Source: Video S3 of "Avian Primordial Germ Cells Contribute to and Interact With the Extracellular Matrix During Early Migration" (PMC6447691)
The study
The authors study primordial germ cells (PGCs, the founders of eggs and sperm) and the extracellular matrix around them in early quail embryos, using single-cell RNA sequencing, staining and live imaging.

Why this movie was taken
It is part of the live imaging of unperturbed embryos. A transgenic HH4 embryo (hUbC:H2B-Cerulean-2A-Dendra2) was injected with a fluorescent anti-fibronectin antibody. Red is fibronectin (AlexaFluor 594), blue is nuclei (H2B-Cerulean), green is cell bodies (Dendra2). All cells carry the transgene; PGCs are larger and brighter than the surrounding tissue. One field of the lateral germinal crescent, an extra-embryonic region, seen from the dorsal side: anterior up, embryo to the lower right, extra-embryonic tissue to the left and upper left. Each frame projects 3 confocal slices (2.3 µm each). Stated interval 1.5 min, total 18 min; the file has about 10 frames, so exact frame times are uncertain. Scale bar 50 µm. A yellow arrow marks one PGC.

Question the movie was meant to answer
How do PGCs, the surrounding tissue and fibronectin behave relative to one another over time?

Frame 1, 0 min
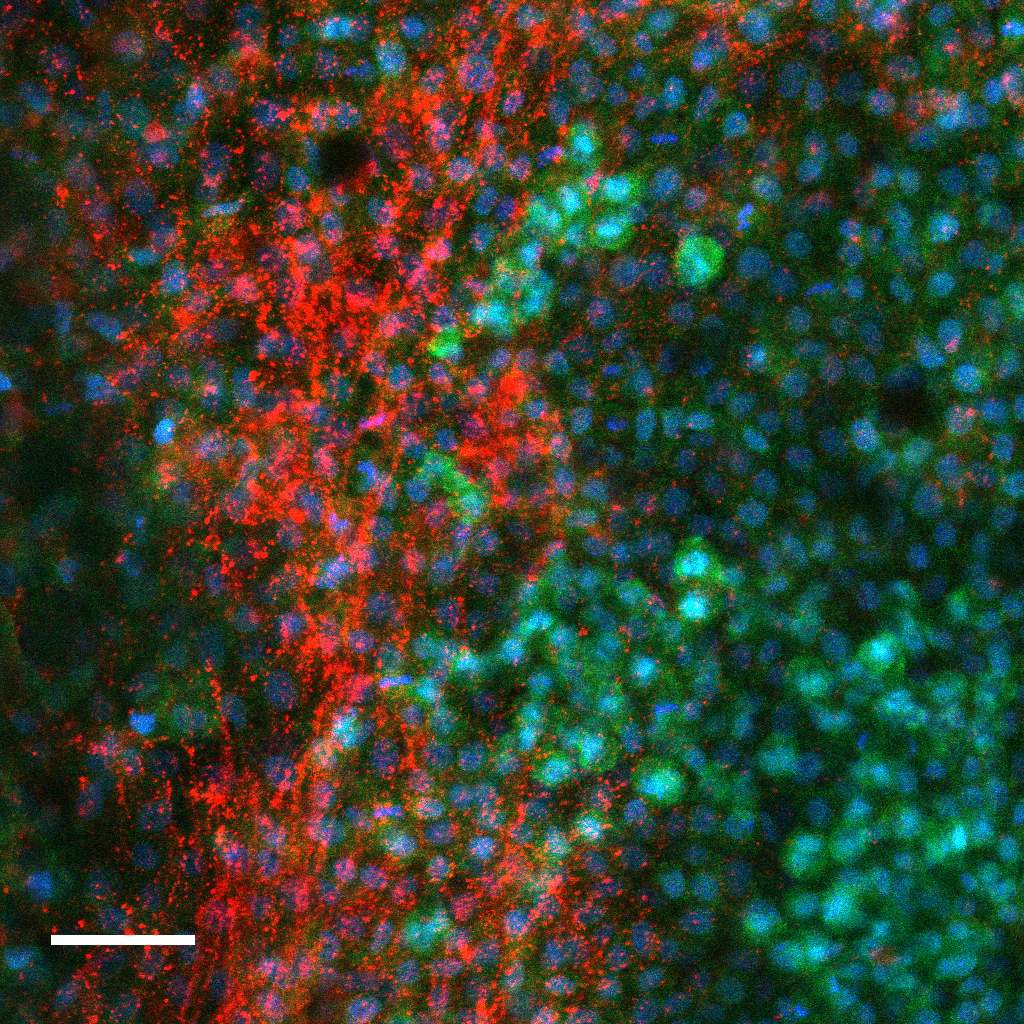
The germinal crescent is where avian primordial germ cells (PGCs) gather during gastrulation, after leaving the epiblast and before entering the blood vessels that later carry them toward the gonads. In chick and quail, the epiblast is an epithelial sheet with a fibronectin-rich matrix on its basal side, while hypoblast and endoderm lie beneath. Cells assemble secreted fibronectin into fibrils largely through integrins, and the fibrils can serve as a substrate for crawling or be carried along by moving tissue. Because the injected antibody marks extracellular fibronectin, the movie can test whether PGCs move through the matrix or travel with it and their neighbours.

At the start, fibronectin forms a dense band along the embryo's flank, punctate and meshlike anteriorly and more fibrillar posteriorly. It is sparse among the embryo-side nuclei, though a thin optical section through curved layers could exaggerate that boundary. Large, Dendra2-bright cells, probably PGCs, sit singly and in clusters mainly along the band's embryonic edge, with a few inside it. Some are rounded, while an irregular, elongated group lies among the matrix; shape alone cannot show migration. The many bright cells nearer the embryo are harder to identify. Compact, bar-like nuclei resemble metaphase plates, suggesting the surrounding tissue is proliferating.

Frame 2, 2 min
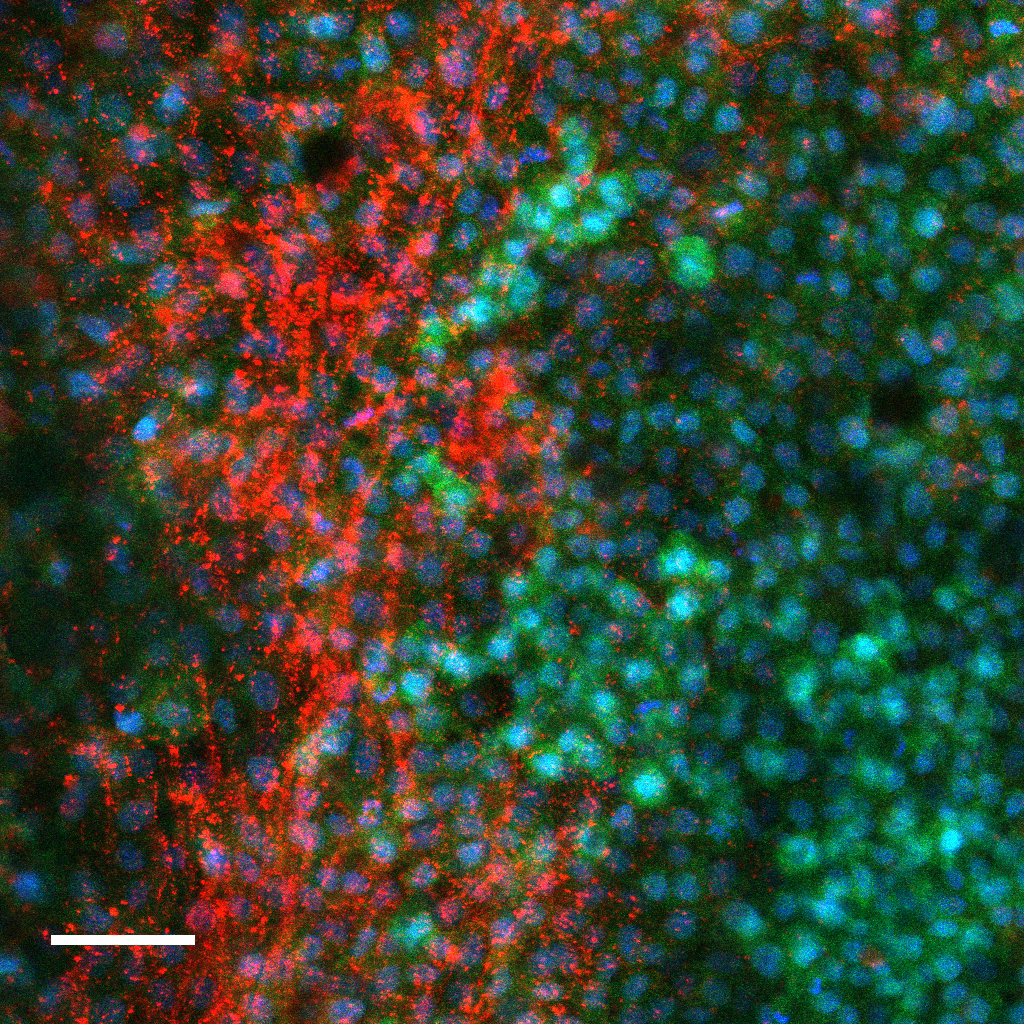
The PGC clusters, their somatic neighbours and the fibronectin matrix shift together, away from the embryo toward the extra-embryonic side. Nuclei, the PGC clusters and the dense fibronectin patches mostly travel about 3-6 µm, and neighbours largely keep their order. The irregular PGC group stays beside the same matrix patch, so most PGC displacement so far needs no crawling through fibronectin. The lone rounded PGC is an exception: its body and nucleus move only about 2 µm while the nuclei around it move about 5 µm, so it slips toward the embryo relative to them. Shared movement could reflect the outward tissue flow that accompanies blastoderm expansion in birds, but drift of the whole embryo would look similar. Landmarks on the lateral side may move slightly farther than those toward the embryo, hinting at tissue stretch, though one interval cannot establish it.

The small PGC at the matrix edge looks less compact, which could be cortical activity or a focus change. Several plate-like chromosome bars persist, supporting mitosis in the surrounding cells, with no clear anaphase yet.

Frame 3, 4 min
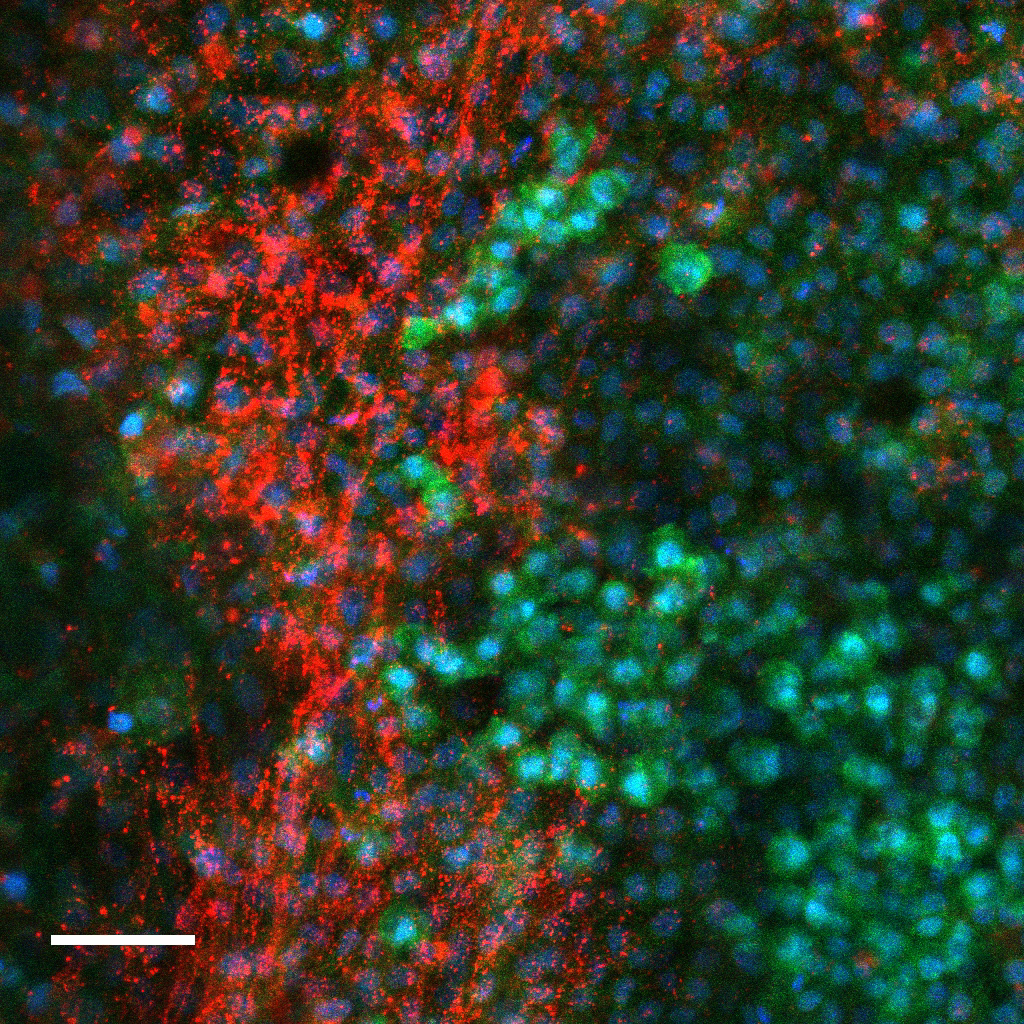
The PGCs keep riding outward with the tissue and its fibronectin. The clustered PGCs, the irregular pair and the adjoining dense matrix patch shift another 3-5 µm or so toward the extra-embryonic side, so most of their travel still looks passive. Small somatic nuclei move about 5-6 µm, a little farther than the fibronectin, a first hint that the cell sheet and matrix are not rigidly tied. The small PGC at the matrix edge is compact and angular again but keeps its spacing from the next PGC in the chain. Its earlier blurring was therefore not a step into the matrix, though cortical remodelling remains possible.

The lone rounded PGC again moves only about 2 µm, so it has now fallen roughly 7 µm behind the nuclei around it. Two steps of lag make local slippage likely, but being left behind is not yet migration. Some lateral nuclei move no farther than embryo-side ones, which weakens my earlier suggestion of stretch.

Beside the anterior cluster, a chromosome plate turns from nearly horizontal to oblique, consistent with spindle rotation in a metaphase cell. Embryo-side Dendra2-bright cells stand out more sharply, probably from a changed optical section rather than new expression.

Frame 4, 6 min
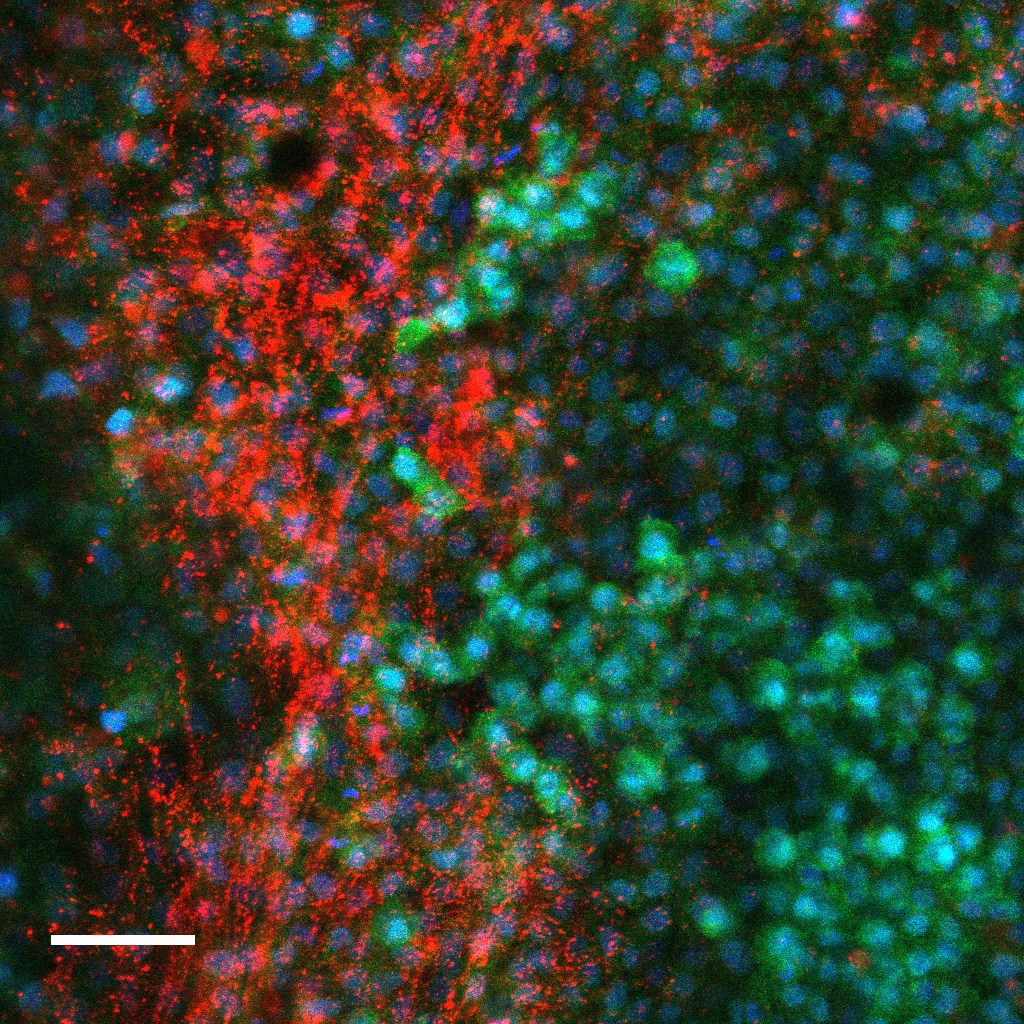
The PGCs, somatic nuclei and fibronectin still drift outward together by about 3-5 µm, but a few PGCs now change shape within that shared flow. The irregular pair beside the dense matrix patch draws out into a straighter, clearer rod with a pointed embryo-facing end. Its two nuclei stay about 16 µm apart, so it is the cell outline rather than the nuclear spacing that changes, and the patch moves with the pair. This could be active reshaping, local strain from the tissue or a sharper focus; it does not yet show crawling along fibronectin.

The small PGC at the matrix edge elongates toward its neighbour, suggesting cortical remodelling or cell-cell contact; it shows no bright nucleus of its own here, so it may instead be a lobe of that neighbour. The lone rounded PGC now keeps pace with nearby nuclei, so its slippage has stopped, although the lost ground is not made up.

Farther posteriorly, a nearly level row of probable PGCs becomes an oblique string. They may be rearranging, but a changed optical section could reveal different cells. Several chromosome plates persist, with no clear anaphase.

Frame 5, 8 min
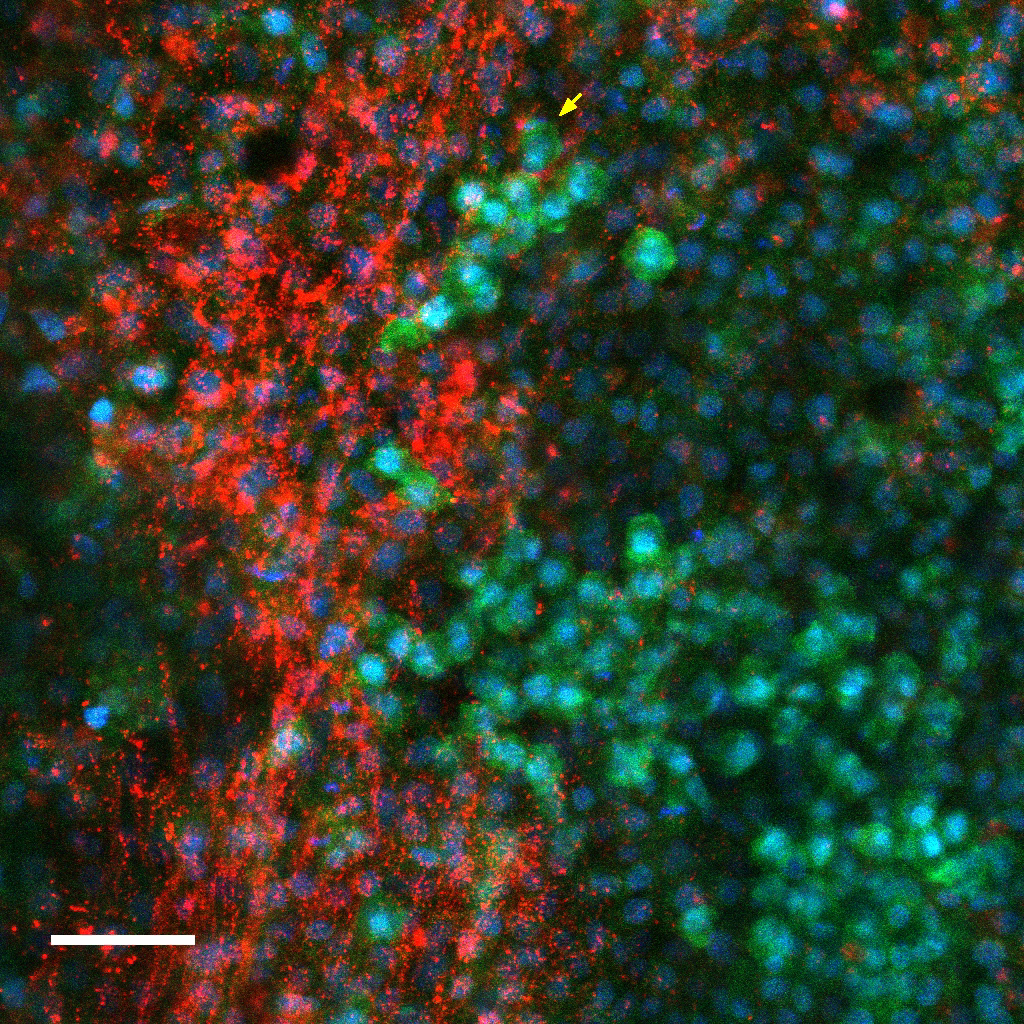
The PGCs remain embedded in a shared outward flow, now about 5-8 µm for many landmarks. The anterior cluster moves around 6 µm. The lone rounded PGC moves nearly 10 µm and outruns the somatic nuclei beside it by about 4 µm, mostly anteriorly, after lagging earlier; active movement or a local push by neighbours could explain the reversal. Several posterior embryo-side cells move less.

The irregular pair bends while its nuclear spacing hardly changes, staying roughly with the fibronectin patch. Its earlier straightening therefore looks like deformation, not crawling. The small matrix-edge PGC lies about 2 µm closer to its neighbour's nucleus, which favours contact, cortical contraction or a shared cell body over invasion. The arrowed PGC sits at the cluster's anterior tip, cupped by two thin fibronectin strands that meet beside the cluster, with cytoplasm ahead of its nucleus on the open side.

Two somatic cells now enter anaphase: the plate within the matrix and the one beside the anterior cluster have each split into paired chromosome masses about 10 µm apart. The posterior string blurs, so its earlier realignment was probably largely optical.

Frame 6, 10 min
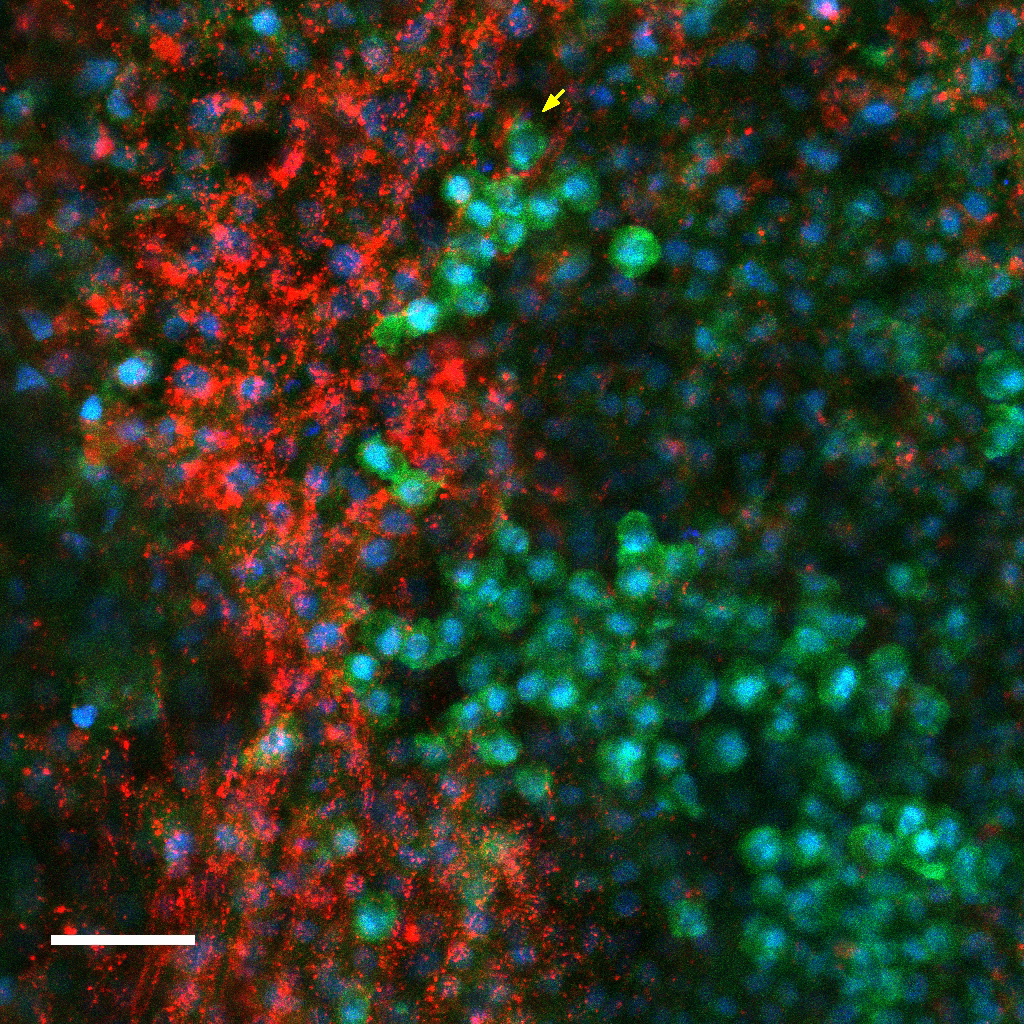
The PGCs are still carried outward with their neighbours and the fibronectin matrix. Most of the anterior cluster, lateral nuclei and the dense matrix patch each move about 3-6 µm. The lone PGC moves about 5-6 µm and no longer outruns nearby nuclei, so its extra travel came as a burst.

Within that flow, PGC shape still fluctuates. The irregular pair opens up again: its nuclei separate by about 1 µm because the inner one lags, and the two rounded bodies now join through a narrow waist. They are probably two adherent cells being tugged by tissue strain or cortical tension, although a persistent bridge after division is possible. The arrowed PGC is rounder and stays in its cup of fibronectin, with cytoplasm still mainly on the anterior side of its brightest nuclear signal and no net advance. The cluster's most embryo-facing PGC lags by about 2 µm, hinting at loose packing. The small matrix-edge body now looks continuous with the nucleus-bearing PGC beside it, so it is probably that cell's lobe.

Both somatic anaphases proceed: their sister chromosome sets become compact and lie about 18 µm apart, confirming division in the surrounding tissue. Embryo-side cells and the posterior string look crisper, consistent with a focus shift.

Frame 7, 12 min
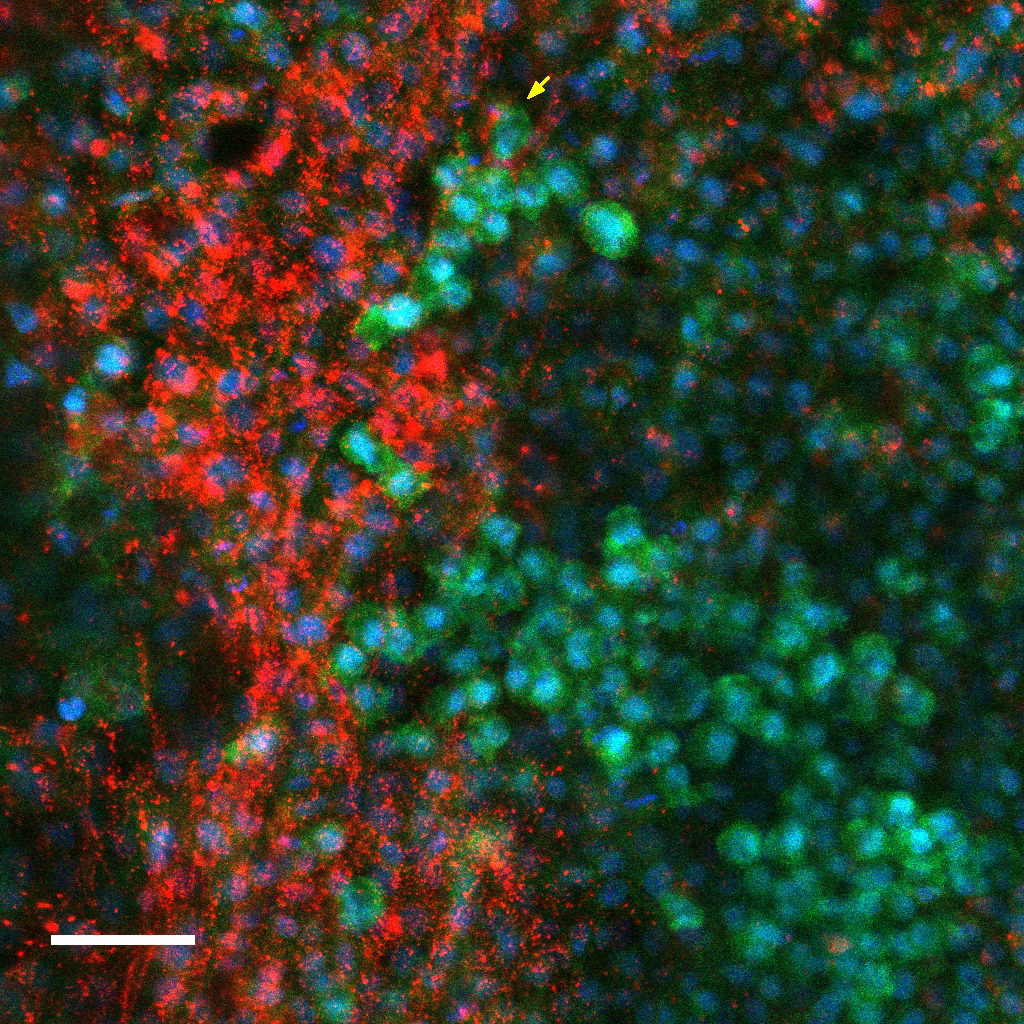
The lone rounded PGC now gives the strongest sign so far of active movement on top of the shared flow. Nearby somatic nuclei and most of the anterior cluster shift about 5-8 µm outward and anteriorly, while this PGC covers 11-12 µm, closing on the nearest cluster member by 5-7 µm. Its body and nucleus lengthen roughly along its path, as expected if actomyosin contraction drives it forward, though it shows no clear protrusion and local squeezing by neighbours could contribute. Together with its extra travel at 8 min and the pause at 10 min, this suggests intermittent movement. It is moving where little fibronectin is visible, so a dense fibrillar track seems unnecessary here.

Other PGCs still travel with the matrix. The arrowed PGC remains between its two fibronectin strands. The irregular pair's nuclei separate by another 2 µm because the inner one falls behind both its partner and the adjoining fibronectin, consistent with continued stretching. More nuclei appear within the matrix, probably from a focus shift.

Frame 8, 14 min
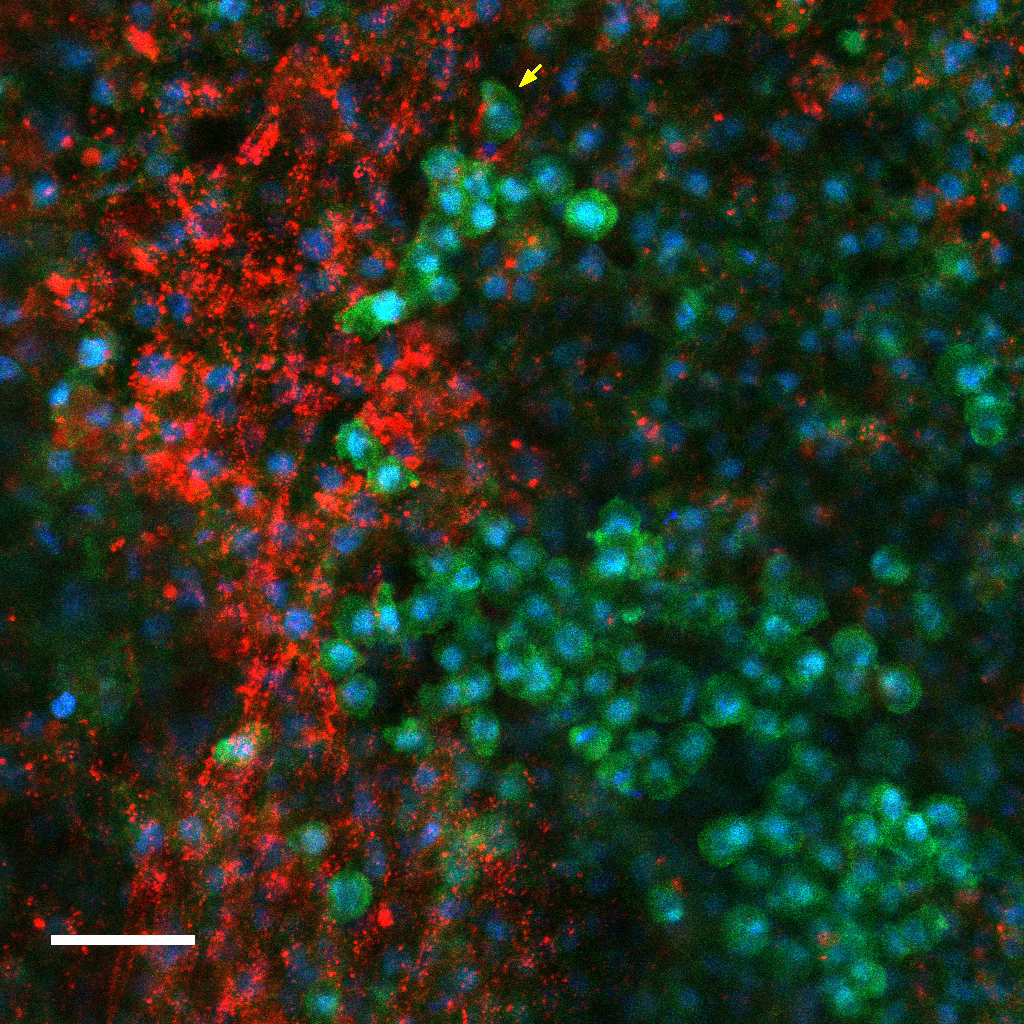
The arrowed PGC starts to leave the anterior cluster. Its body advances about 6 µm anteriorly relative to the two fibronectin strands that have cupped it, and its nucleus moves at least as far, so a gap opens behind it. Cytoplasm lies ahead of the nucleus and tapers toward the open end of the cup. A leading bulge alongside movement relative to both neighbours and matrix favours active motility.

The lone rounded PGC keeps gaining on the cluster. It moves about 8 µm, while nearby cluster members move about 5 µm, closing the gap to the nearest by 3-4 µm until their cell edges almost touch. Its body and nucleus become rounder, consistent with relaxation after a contractile stretch, but nearby somatic nuclei move about 6 µm, so shared flow explains much of this step.

The irregular pair's nuclei come about 2-3 µm closer and both bodies turn angular beside the same fibronectin patch. The stretch has reversed, suggesting adherent cells deforming rather than invading. The small matrix-edge PGC keeps a cytoplasmic lobe toward the matrix, no farther from its nucleus than before. Crisper posterior PGC outlines and sparser fibronectin probably reflect focus, not matrix loss.

